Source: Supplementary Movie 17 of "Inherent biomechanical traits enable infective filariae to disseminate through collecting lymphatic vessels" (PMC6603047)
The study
The authors put fluorescently labelled nematodes into the skin of living, anaesthetised mice and film them. They use infective larvae of the rodent parasite Litomosoides sigmodontis and, for comparison, nematodes isolated from soil (bacteria feeders and plant parasites) that are not parasites of vertebrates.

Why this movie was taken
It belongs to the soil-nematode part. About 30-50 nematodes, stained with the red dye TRITC, were injected into the dorsal skin at the tip of the ear of a female BALB/c mouse and imaged under a fluorescence stereomicroscope through intact skin, without surgery or vessel staining. Single panel, one channel: red is the TRITC label on the nematodes; the paper does not identify the fainter lines and small spots. In these experiments imaging was sometimes paused because strong light can affect the worms; whether it was here is not stated. The printed clock runs from 0 to about 32 min 26 s over 280 frames (about 7 s apart on average). Scale bar 75 µm.

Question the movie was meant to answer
What does a soil nematode do in mouse ear skin, and how do its shape, position and activity change over time, if at all?

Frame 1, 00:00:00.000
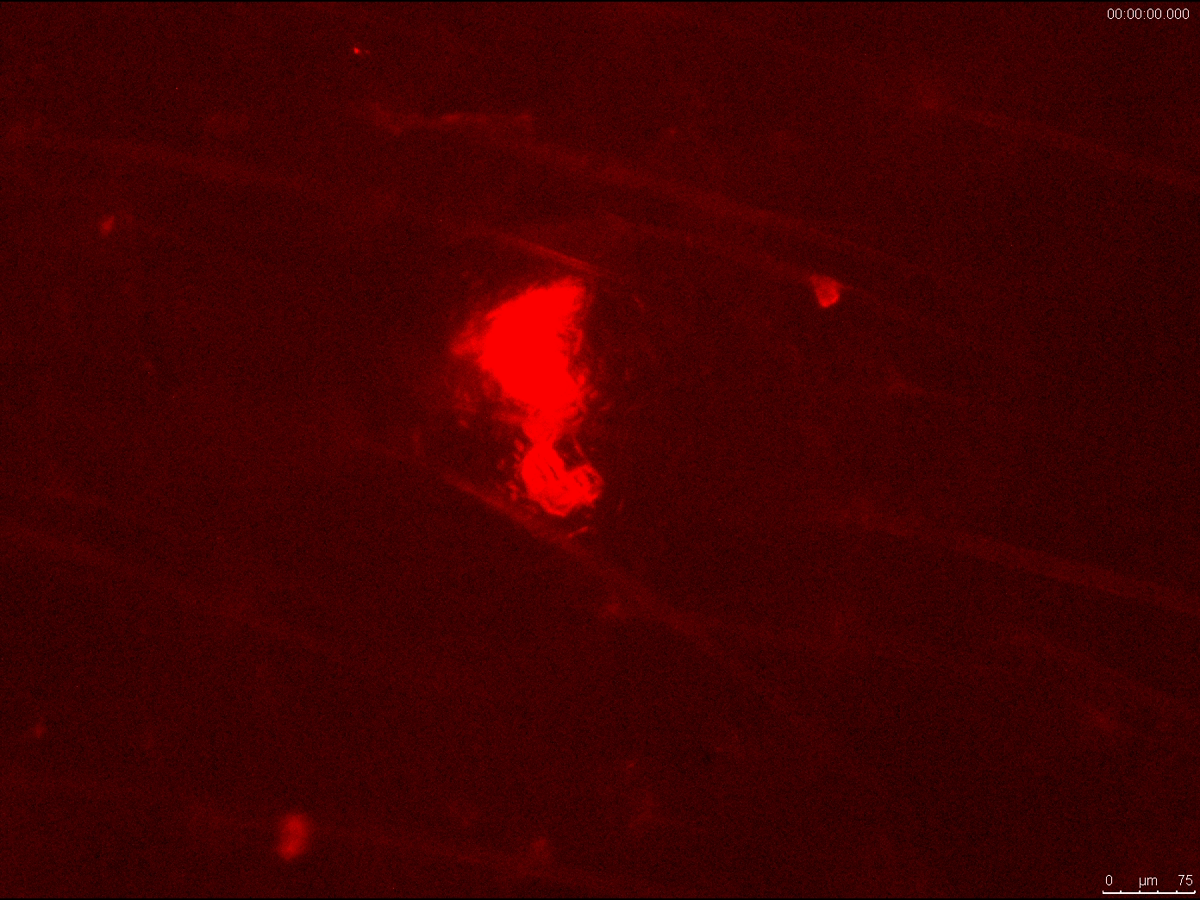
A soil nematode has been placed in the dermis of a living mouse's ear, a dense, warm mesh of collagen fibres, vessels and resident immune cells quite unlike the water films between soil particles. A nematode moves by contracting longitudinal muscles on one side of the body against a pressurised body cavity and an elastic cuticle. The resulting bends push against the surroundings, so the matrix can give it grip or confine it. TRITC binds amines; in live filarial larvae it diffuses inside and stains internal organs as well as the cuticle (PMC6978462), so here it probably marks the whole body and reports where the worm is, not whether it is alive. Infective filarial larvae must travel through skin to reach vessels, and this comparison asks whether a worm with no such history can move here too, or merely bends in place or stays still.

At the start the worm appears bunched up rather than stretched out: the label spans about 200 µm in all, with a compact mass joined by a narrow neck to a smaller part with curved, looped contours, probably folded body. The larger part is saturated, so overlapping coils, more than one worm or leaked dye cannot be separated. Fainter lines running through the tissue may be hairs, fibres or vessels. Movement cannot be judged yet.

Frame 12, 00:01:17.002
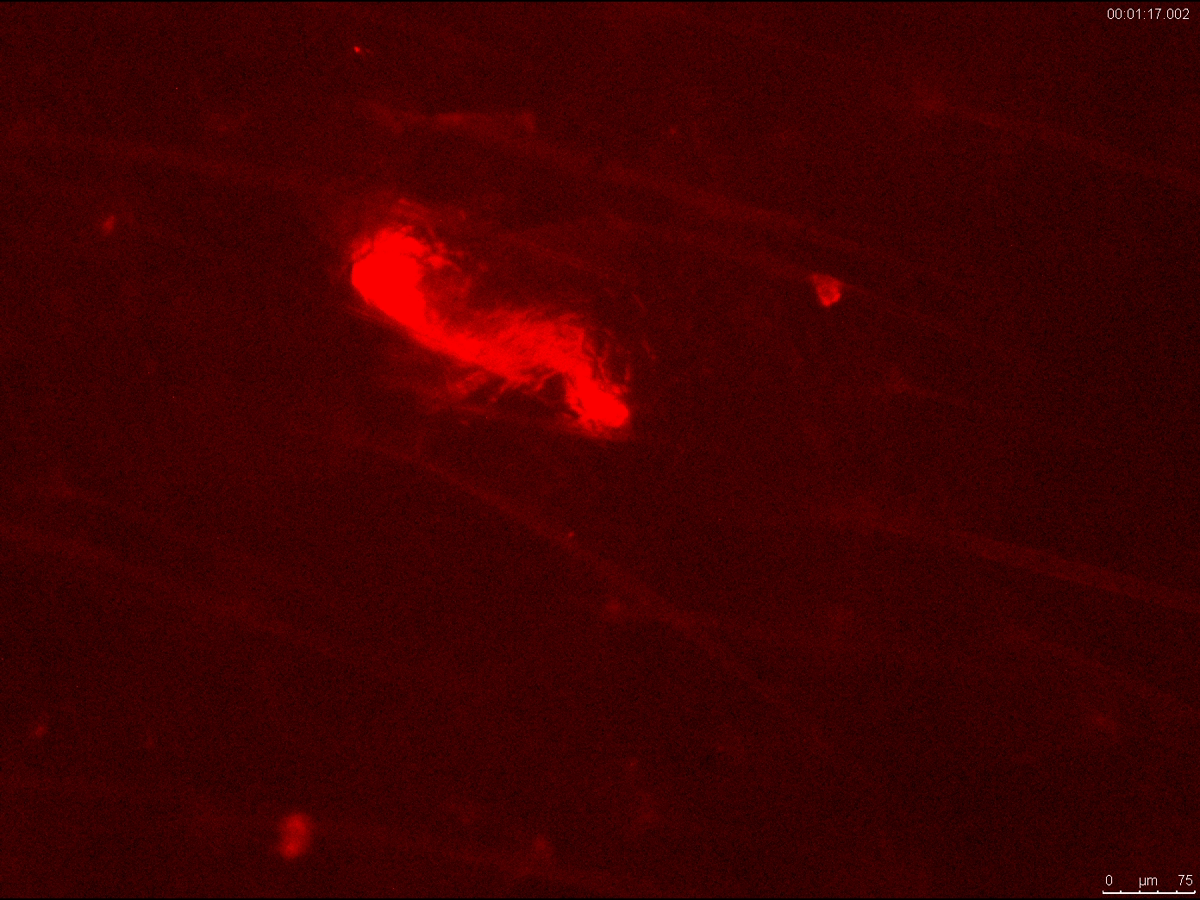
The worm is alive and its body-wall muscles are working: within 77 s it repeatedly refolds its body, while the small spots in the surrounding skin stay put, so the mouse or tissue shifting cannot explain the change. It first draws in the smaller looped part, which is gone by about 21 s, while an end points out from the opposite side; it then curls into a compact shape with one and briefly two dark centres, probably open loops of body. From about 1 min one end extends outward, and the worm now lies as a shallow S spanning roughly 260 µm.

Such deep bends probably come from alternating contraction of opposing muscles. The room to coil suggests loose matrix, or a fluid pocket left by the injection. One end has reached about 75 µm into new ground, but the body as a whole has shifted less than its own length, so this could be uncoiling rather than crawling. The changes fit one folded worm, though glare still hides overlaps.

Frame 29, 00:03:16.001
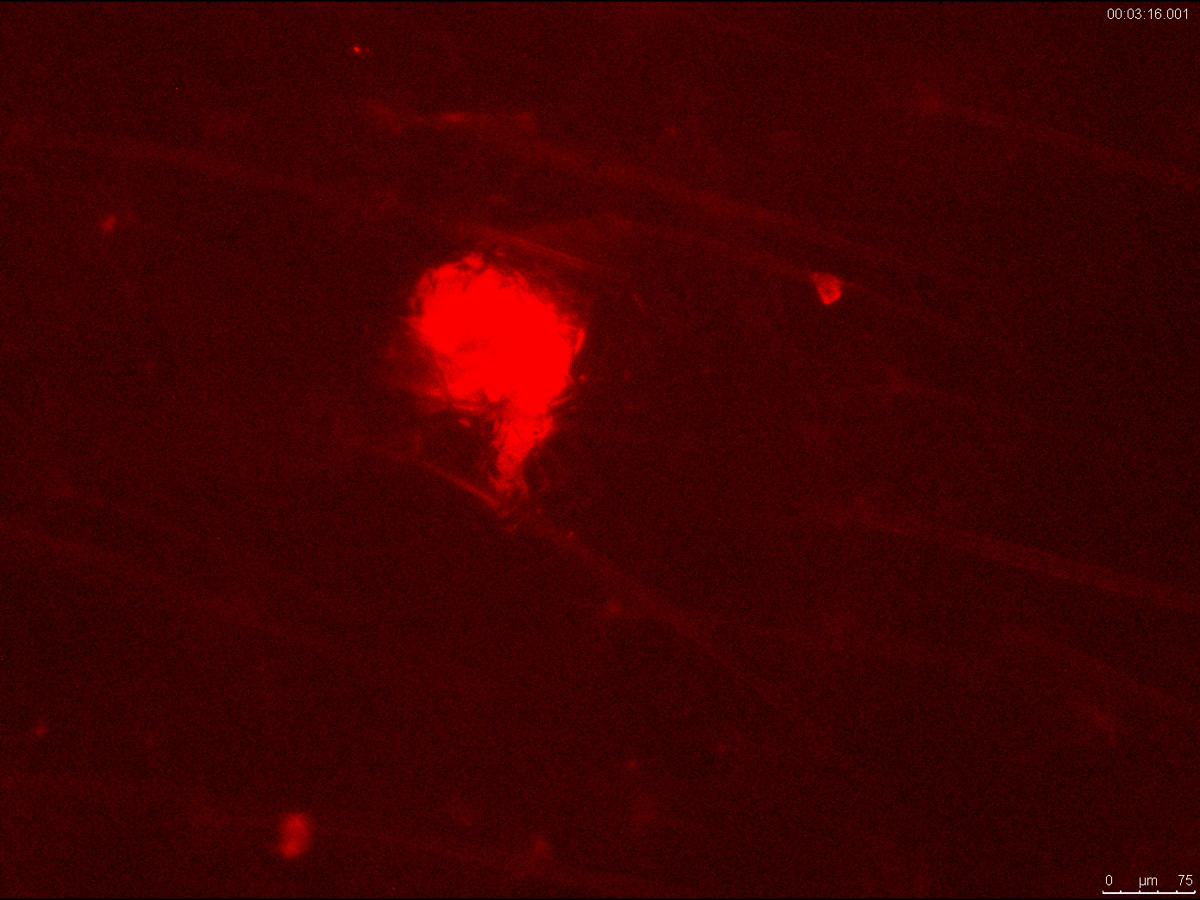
The worm is bending vigorously without getting anywhere, which supports uncoiling over crawling as the reading of its earlier reach. By about 2 min it straightens into a tapered form roughly 300 µm long, but it then gives up that ground. Between about 2:20 and 2:34 the bulk of its body swings from one end of the occupied area to the other and closes a small loop, and it then gathers into a mass about 140 µm across. A narrow end still projects and changes direction by 3:16, probably a head or tail tip probing or flexing.

The centre of the body has shifted only tens of micrometres. Crawling needs bends that travel along the body against firm lateral contacts; this worm's muscles clearly produce force, but its folds probably slip within a soft pocket or meet matrix they cannot part. Nearby tissue lines brighten where the worm lies close, probably scattered light rather than dye transfer.

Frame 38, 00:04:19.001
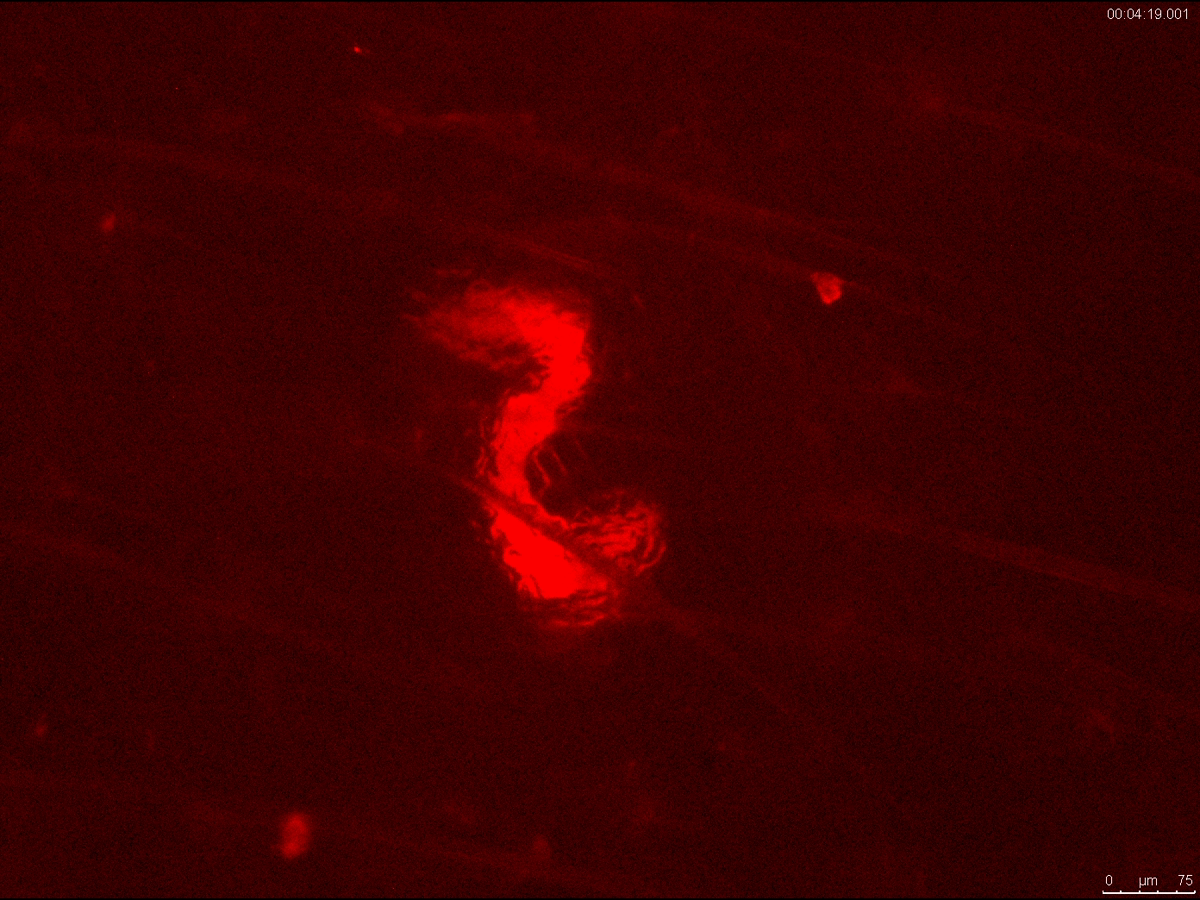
The worm now extends in a way that looks more like crawling, feeding its body out of the coil and into new ground. From about 3:30 the coil opens into a hook, and the narrow end advances and curls up to about 130 µm from where it began. By 3:58 the hook has shortened while the bend behind it stays nearly fixed in the skin, as if the body slid along its own curve. That would need matrix firm enough to push against, although simple uncoiling could contribute. By 4:12 the other end swings outward, leaving a deep S.

The traced body is roughly 400 µm long, so the earlier 300 µm shape was probably partly folded or tilted. The advancing end passes beneath one tissue line, which shadows the label and so lies above it, probably a hair or a vessel. The body's centre has shifted by nearly 100 µm, still well under one body length, and earlier gains were lost, so sustained travel is unproven.

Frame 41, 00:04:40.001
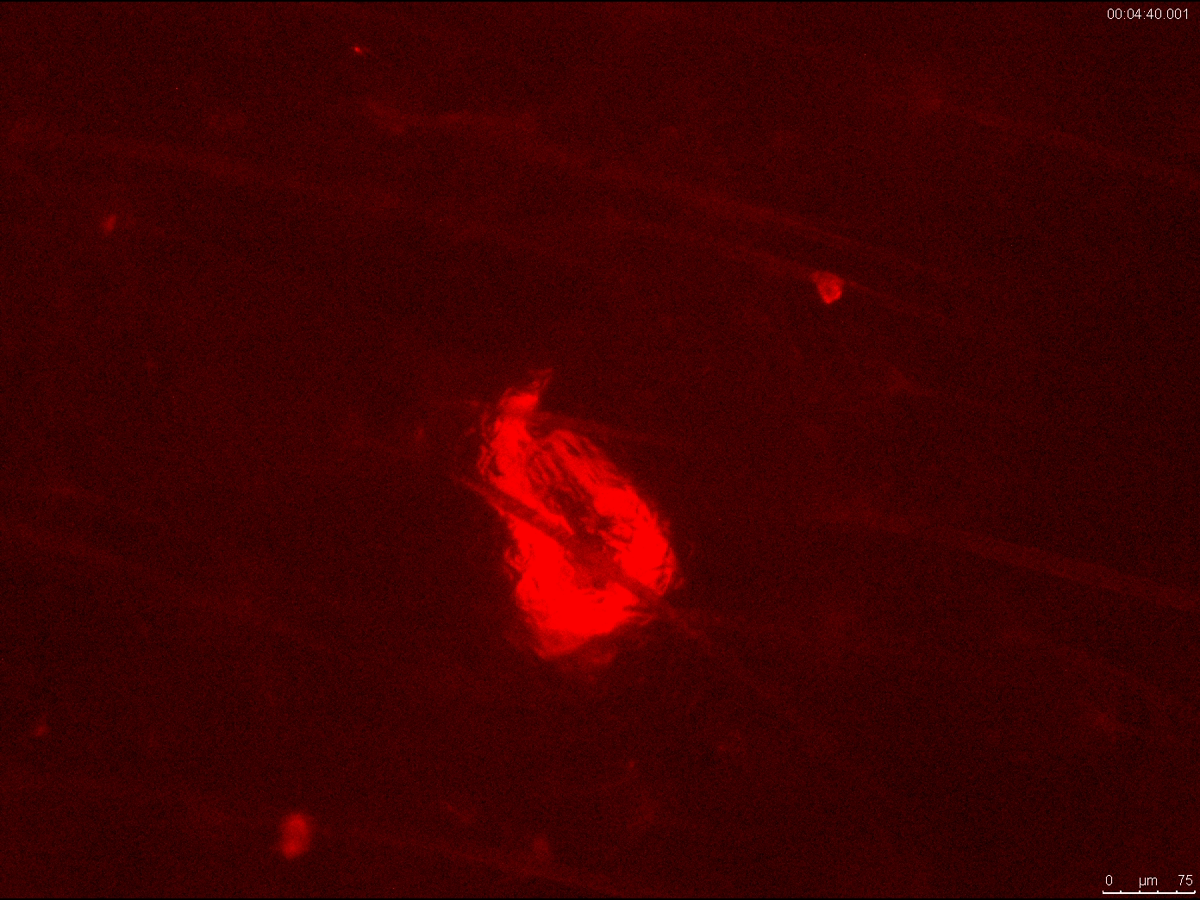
The worm now slides along its own curve, the clearest crawling-like movement so far, but its path turns back on itself. Over 21 s the outlying end of the S withdraws along the ground its body already occupied, roughly 150-200 µm of path, showing a thin tapered tip at 4:33, probably the tail. Meanwhile the hooked end thickens and lengthens by about 100 µm, curling round to lie beside the middle of the body and close a narrow loop.

The bend between them hardly moves in the skin, as expected if bends pass along the body while matrix or pocket wall resists sideways slip. That weakens the earlier idea that its folds mostly slip, at least here. Tilting out of focus could hide some length, but would not readily make the tip follow this track.

The worm can apparently gain traction, yet a sustained bend to one side turns this into coiling: its centre shifts only about 70 µm and it gives up the ground it had just reached.

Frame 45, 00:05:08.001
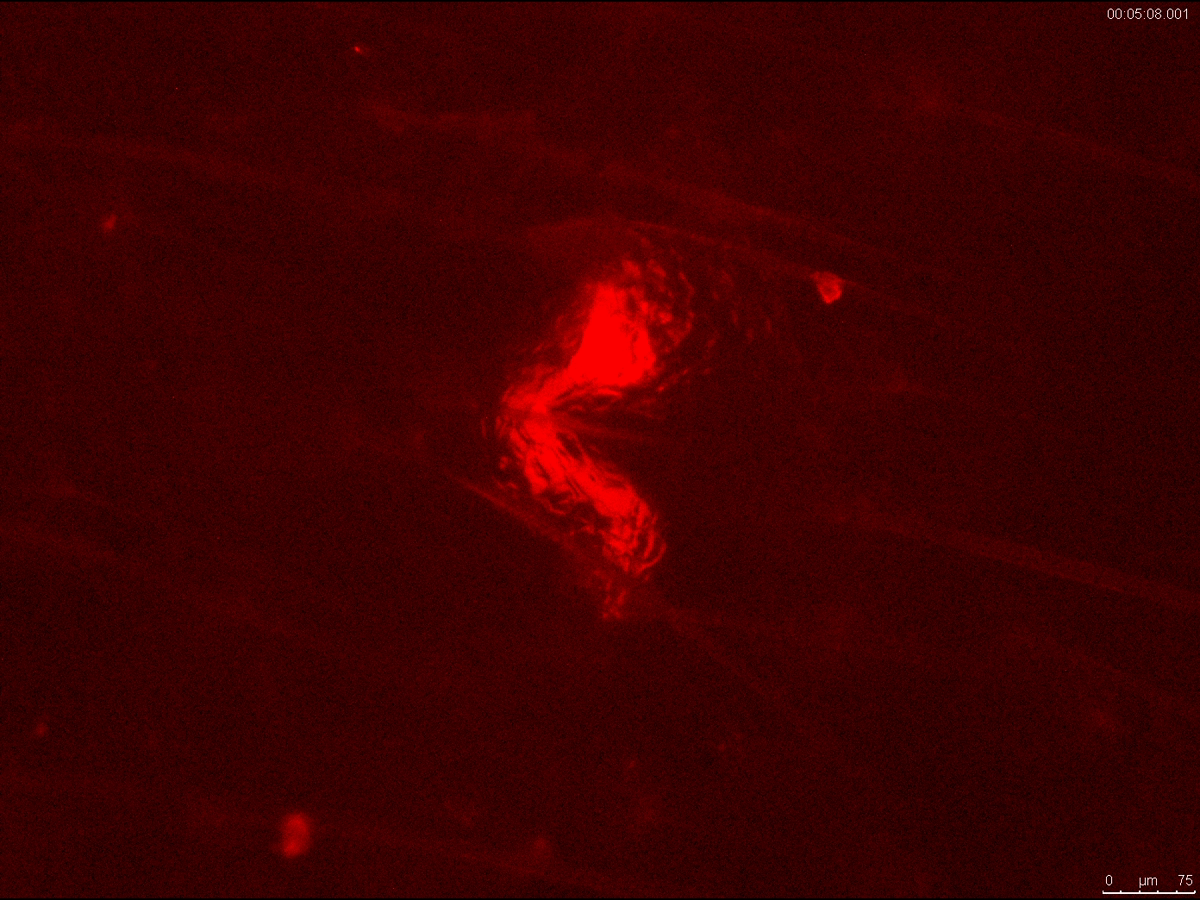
The worm crawls out of its own coil, and this time its rear follows. The loop first closes by 4:47. From 4:54 a narrow end emerges beside the old turn and bends to the opposite side, reaching roughly 140 µm beyond the loop by 5:08. This is mostly not fresh skin: about 80% of the area the worm now covers it had already occupied since filming began, so it may be reusing opened matrix. The most likely reading is that the hooked end, probably the head, kept going past the tail. The rest of the body then lies along the track that end had laid down, while the rear drains out of the old loop until only a thin, dim tip remains.

Plain uncoiling would not readily empty the rear like this. The switch in bending side suggests that muscle activity alternated again, and the new bend stays almost fixed in the skin, so the matrix probably gives grip. This revises the last note: the one-sided bend was temporary, not a trap. The body's centre shifts about 100 µm, still under one body length, and the broad, saturated front may already be folding again.

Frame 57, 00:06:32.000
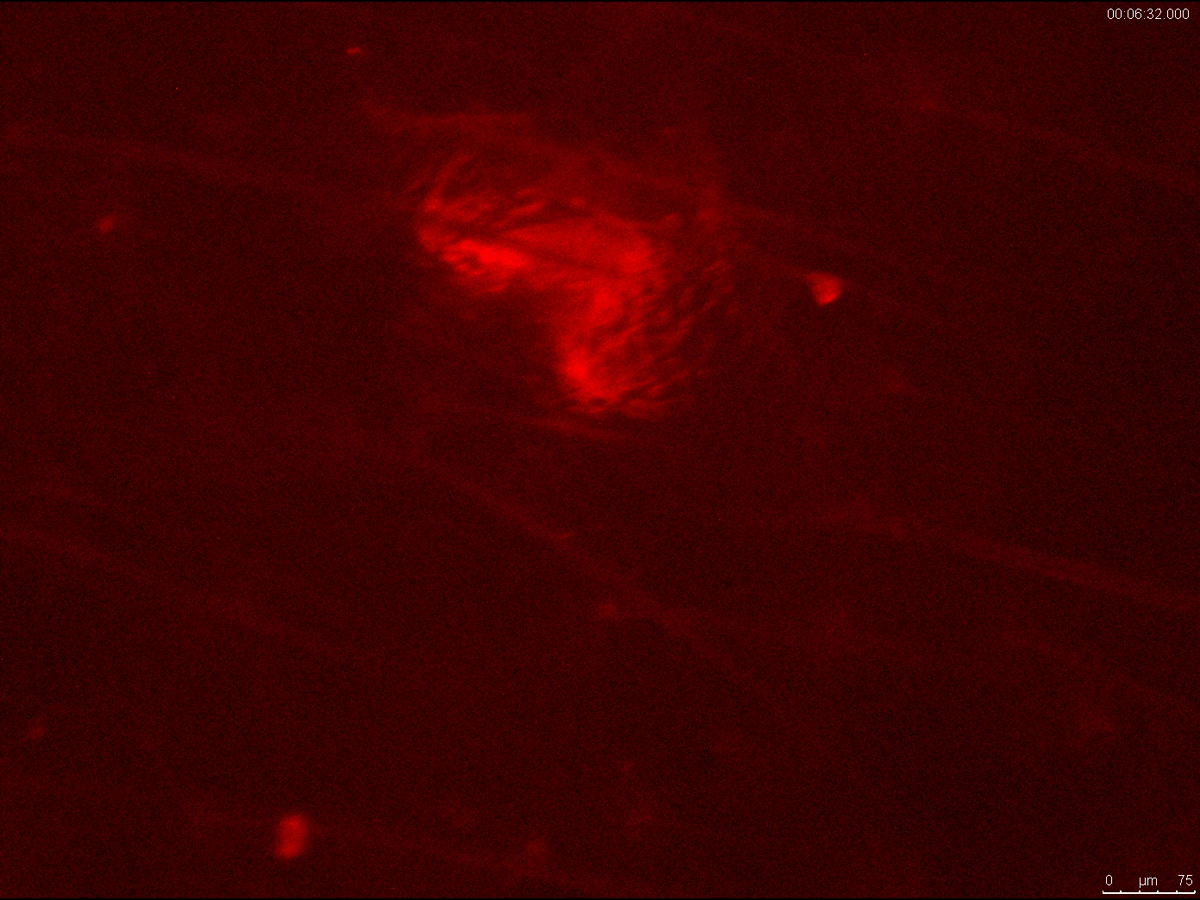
The worm slides backward and then forward through the same S-shaped path before crawling out of it. By 5:50 its bulk has passed back through the old turn into a mass at the rear, its centre moving about 110 µm in 21 s. By 6:04 it has returned, with its front curving over skin it had occupied earlier. Because the middle bends hardly move during this shuttling, matrix or a pocket wall probably guides the body. In C. elegans, different motor-neuron oscillators drive forward and backward movement (PMC5780044), and switching between them produces such reversals, so the leading end alone cannot identify the head.

Grip is incomplete, however. At 6:18 the rear leaves the old turn and swings to the opposite side, then by 6:32 draws in behind the front. The body's centre ends about 105 µm from where it was at 5:08, still under one body length, but about a quarter of the area it covers is now new skin. The old area empties and its bright tissue line fades, supporting scattered light. The worm looks dimmer and softer while a nearby tissue spot stays about as sharp as before, so it probably lies deeper.

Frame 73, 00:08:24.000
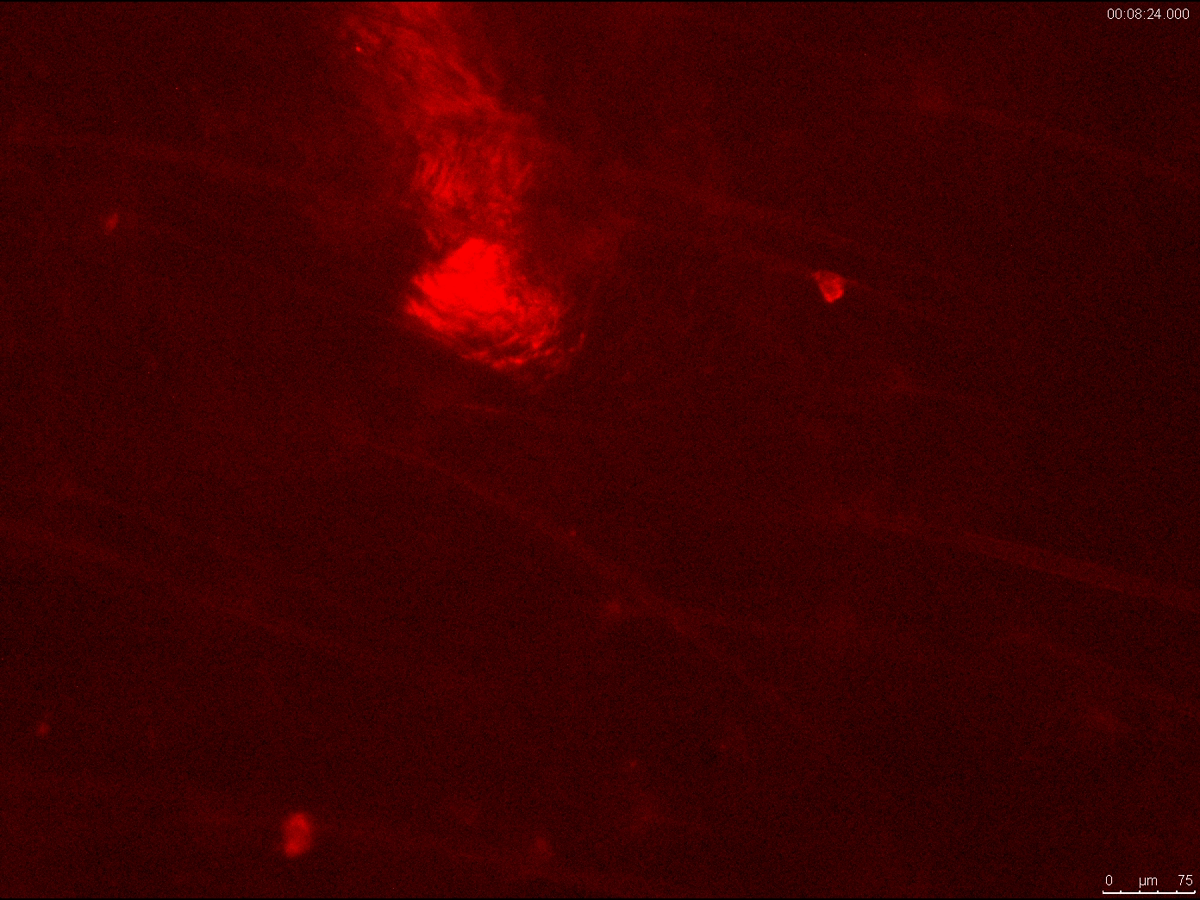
The worm is making its most directed advance so far: one end leads out of view while the rest is drawn after it round a bend. First it slips sideways. By 6:53 the limb that projected across the skin at 6:32 has gone, and the body forms a U with two raised arms. One arm reaches the edge of the field by 7:07, then the U changes little until about 7:28. From 7:49 the other arm fades as label gathers in the bend, and by 8:24 that bulk has moved about 60 µm to the base of a nearly straight leading limb.

The trailing arm thus loses roughly 200 µm of path in about a minute, as expected if the body pulls along its own track; sinking deeper could explain fading, but less readily the bulk's shift. The bright rear mass may be folded body or lie nearer the surface. Streaky edges suggest overlying tissue scatters the light, exaggerating body width. With the front unseen, total displacement cannot be measured.

